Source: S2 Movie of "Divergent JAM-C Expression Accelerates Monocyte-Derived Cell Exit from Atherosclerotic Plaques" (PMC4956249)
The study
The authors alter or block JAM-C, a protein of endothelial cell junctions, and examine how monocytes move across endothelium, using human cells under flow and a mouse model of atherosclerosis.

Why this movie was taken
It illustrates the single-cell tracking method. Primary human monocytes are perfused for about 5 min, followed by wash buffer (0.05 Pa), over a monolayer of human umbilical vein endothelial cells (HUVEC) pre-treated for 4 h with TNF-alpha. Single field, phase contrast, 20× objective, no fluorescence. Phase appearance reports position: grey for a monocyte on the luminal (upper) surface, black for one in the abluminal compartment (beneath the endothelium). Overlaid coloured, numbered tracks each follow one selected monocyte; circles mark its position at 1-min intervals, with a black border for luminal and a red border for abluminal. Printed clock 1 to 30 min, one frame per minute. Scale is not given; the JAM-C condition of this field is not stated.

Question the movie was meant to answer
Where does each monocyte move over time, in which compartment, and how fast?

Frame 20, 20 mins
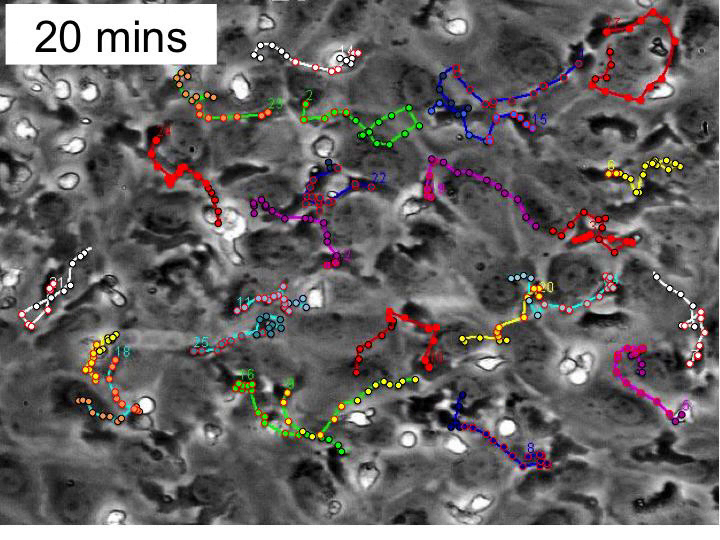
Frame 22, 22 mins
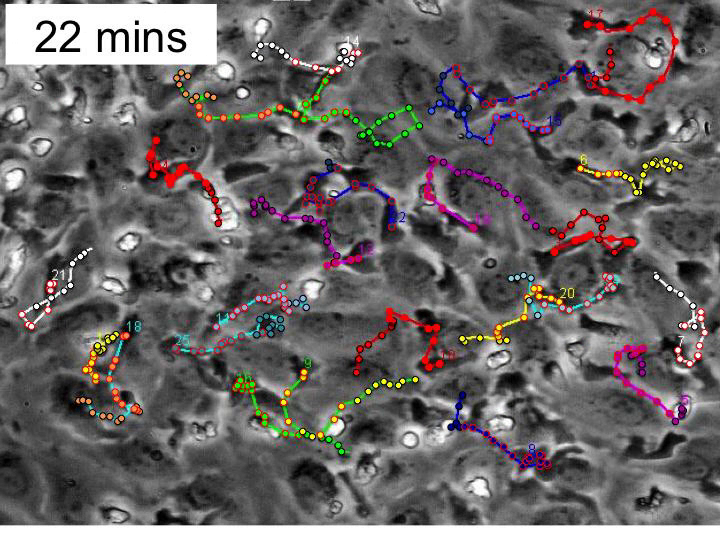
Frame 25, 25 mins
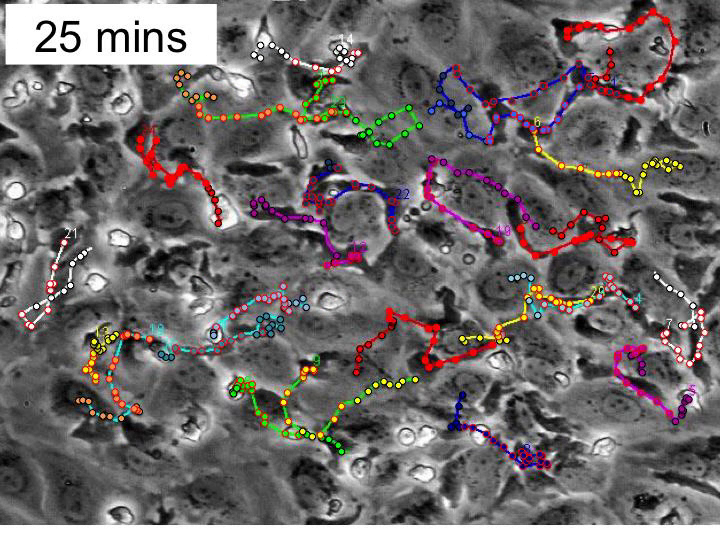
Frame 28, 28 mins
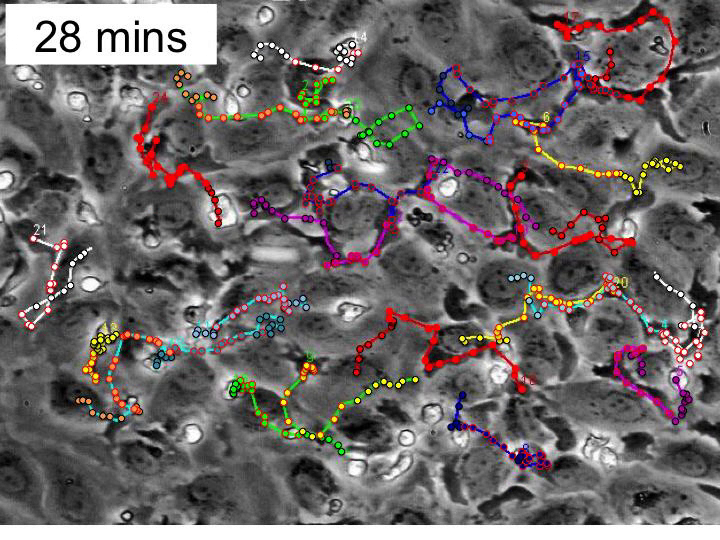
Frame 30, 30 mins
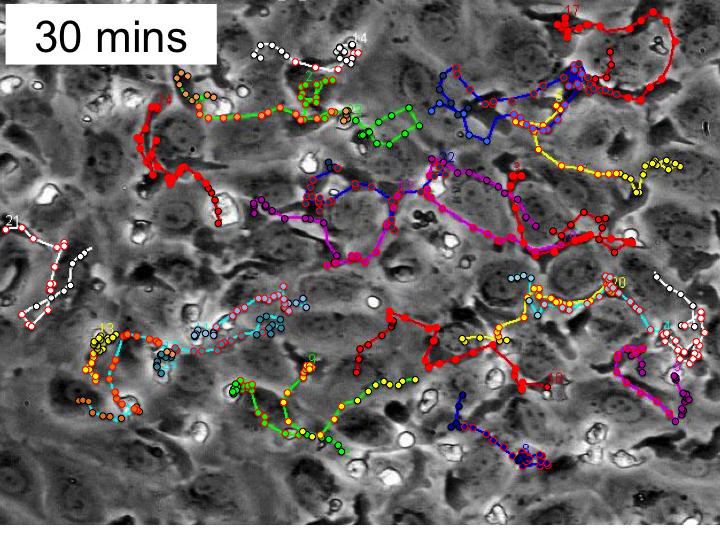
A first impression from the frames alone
Monocytes reuse the same cell-sized loops beneath the endothelium. The frames show independent monocytes entering each other's tracks: 12 takes up 22's path, 22 joins 19's, 19 runs along 3's, 20 follows 4's, and 23 follows 2's. By 30 min the combined tracks nearly enclose whole nuclei. Inference: the subendothelial space is a network of preferred lanes. Candidate causes are exclusion by stiff nuclei, routing beneath cell borders, gaps between endothelial focal adhesions, or a trail (remodelled matrix or loosened adhesion) left by the first cell. Lanes beneath borders would also keep monocytes close to junctions through which they can return. The background mentions neither lanes nor trail-following.

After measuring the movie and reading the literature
Monocytes under endothelium share routes around endothelial nuclei
In one field, 12 of 23 tracked monocytes shared a short stretch of path with another after slipping beneath a blood-vessel cell layer, more than chance predicts, and most kept away from the vessel cells' nuclei; whether the layout of the cells or a trail causes this was not tested.

What is missing comes first: no junction, adhesion or matrix label, no second field (the only other movie cannot score sharing), and an unstated JAM-C condition. Cause is therefore inferred.

Seen: once beneath the HUVEC layer, 12 of 23 digitised monocytes share a short stretch (20-72 px) with another, in 6 main pairs; 11 share nothing. Sixteen per cent of abluminal length runs parallel to and within 8 px of another abluminal track, against 5-7% for randomly placed, rotated or shifted tracks (p 0.003-0.010). Dropping any pair, or the two longest, leaves the excess. Without the parallel requirement two of four nulls are not significant. Luminal tracks show no excess, and cutting abluminal tracks to luminal lengths still leaves 7.6% against 2.2% by chance. Phase-black bodies are visible in the shared stretches.

The first reader's picture needs trimming. No tracked monocyte circles a nucleus alone; the rings combine cells and luminal stretches. 'Following' fits poorly: two pairs go the same way, two opposite, two mixed.

Abluminal monocytes keep away from HUVEC nuclei: 9% of path within 22 px of a nuclear centre against 19-23% at random, and 48% near the midline between nuclei against 30-34%. By track this holds in 18 of 23 on each measure; 5 of 23 go the other way. Jittering the nuclear markers does not remove it. Luminal tracks show no significant nuclear avoidance. Among tracks that share nothing, dark-zone avoidance holds but nuclear avoidance is significant in only one of three nulls.

Geometry is my best explanation, with one result against its sufficiency: a null weighted for nuclei and midlines predicts about 7% sharing at the observed feature values, and 10-13% only when weighted more strongly than the data. The rest could be real borders, focal adhesions, or space loosened by the first passer. Two-way use excludes only a directional trail. Of five pairs timed roughly, one follower was clearly faster, so conditioning is undecided.

The paper does not discuss shared paths in the text, Figs 4, 5, 8 or S1-S3 Figs; S3 Fig plots two of these tracks without comment. The nearest opened work, PMC5810271, already reports T cells sharing pathways under endothelium set by focal adhesions and nuclei, with faster followers; PMC4800500 reports movement round nuclei, PMC8167051 round focal adhesions, and PMC12091226 monocytes along borders on the upper surface. What is left is a monocyte example under flow, in one field, of a known behaviour.

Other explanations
1) Space loosened or widened by the first monocyte, as a substantial contributor: about 20%. For: sharing beyond the geometry null at observed values; reported for T cells (PMC5810271). Against: 2 of 6 pairs run in opposite directions and 2 are mixed, which excludes only a directional trail, not a widened corridor. Of five pairs timed roughly, 1 follower is clearly faster (6 after 15, about 2 v 7 min) and 4 are similar. Undecided.
2) Attraction between monocytes: about 3%. For: 1, 15 and 17 converge. Against: most stretches are reused after the first user has moved on.
3) Chance: about 4%. For: one field, test chosen after the pattern was seen, unoriented proximity not significant in two of four nulls. Against: p 0.003-0.03 for parallel sharing, robust to dropping pairs.
4) Identity swap or digitising error: about 3%. Both bodies of 19/3 and 20/4 are visible together late; 1-min sampling cannot exclude swaps with untracked cells.
5) Flow: shared stretches run in many directions; not tested statistically.

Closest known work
Nearest: PMC5810271 (Lee 2018; opened): T cells under endothelium 'appeared to share common pathways' set by undetached focal adhesions and nuclei; followers faster than leaders. Same: shared subendothelial routes round obstacles. Differs: T cells on glass with IRM. Left as new: only the cell type and setting (human monocytes, TNF-treated HUVEC on collagen/gelatin, flow), a randomisation test, and two-way use, in one field.
PMC4800500 (Song 2016; opened): T cells under endothelium move smoothly round stiff nuclei. Same: nuclear avoidance. Differs: T cells, no path reuse in the passages read.
PMC8167051 (Arts 2021; opened): neutrophils under HUVEC go round focal adhesions; tracks called random. Differs: cell type, no shared routes in the passages read.
PMC12091226 (Honig 2025; opened): human monocytes follow HUVEC boundaries, static, on top of the layer. Differs: compartment, no reuse in the passages read. It reports border preference on the upper surface, where I find none here (luminal midline 23% v 28-30%).
PMC12523990, PMC13403075: not opened.

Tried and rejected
Automatic circle extraction was contaminated by moving labels; tracks were digitised by hand. First overlap script gave no output, rerun coarser. Dark-occupancy map of untracked monocytes was dominated by HUVEC perinuclear darkness. Leader/follower timing by colour appearance is unreliable where tracks overlap. S3 Fig scale (about 0.27 um per original pixel) makes monocytes implausibly small, so pixels are used.

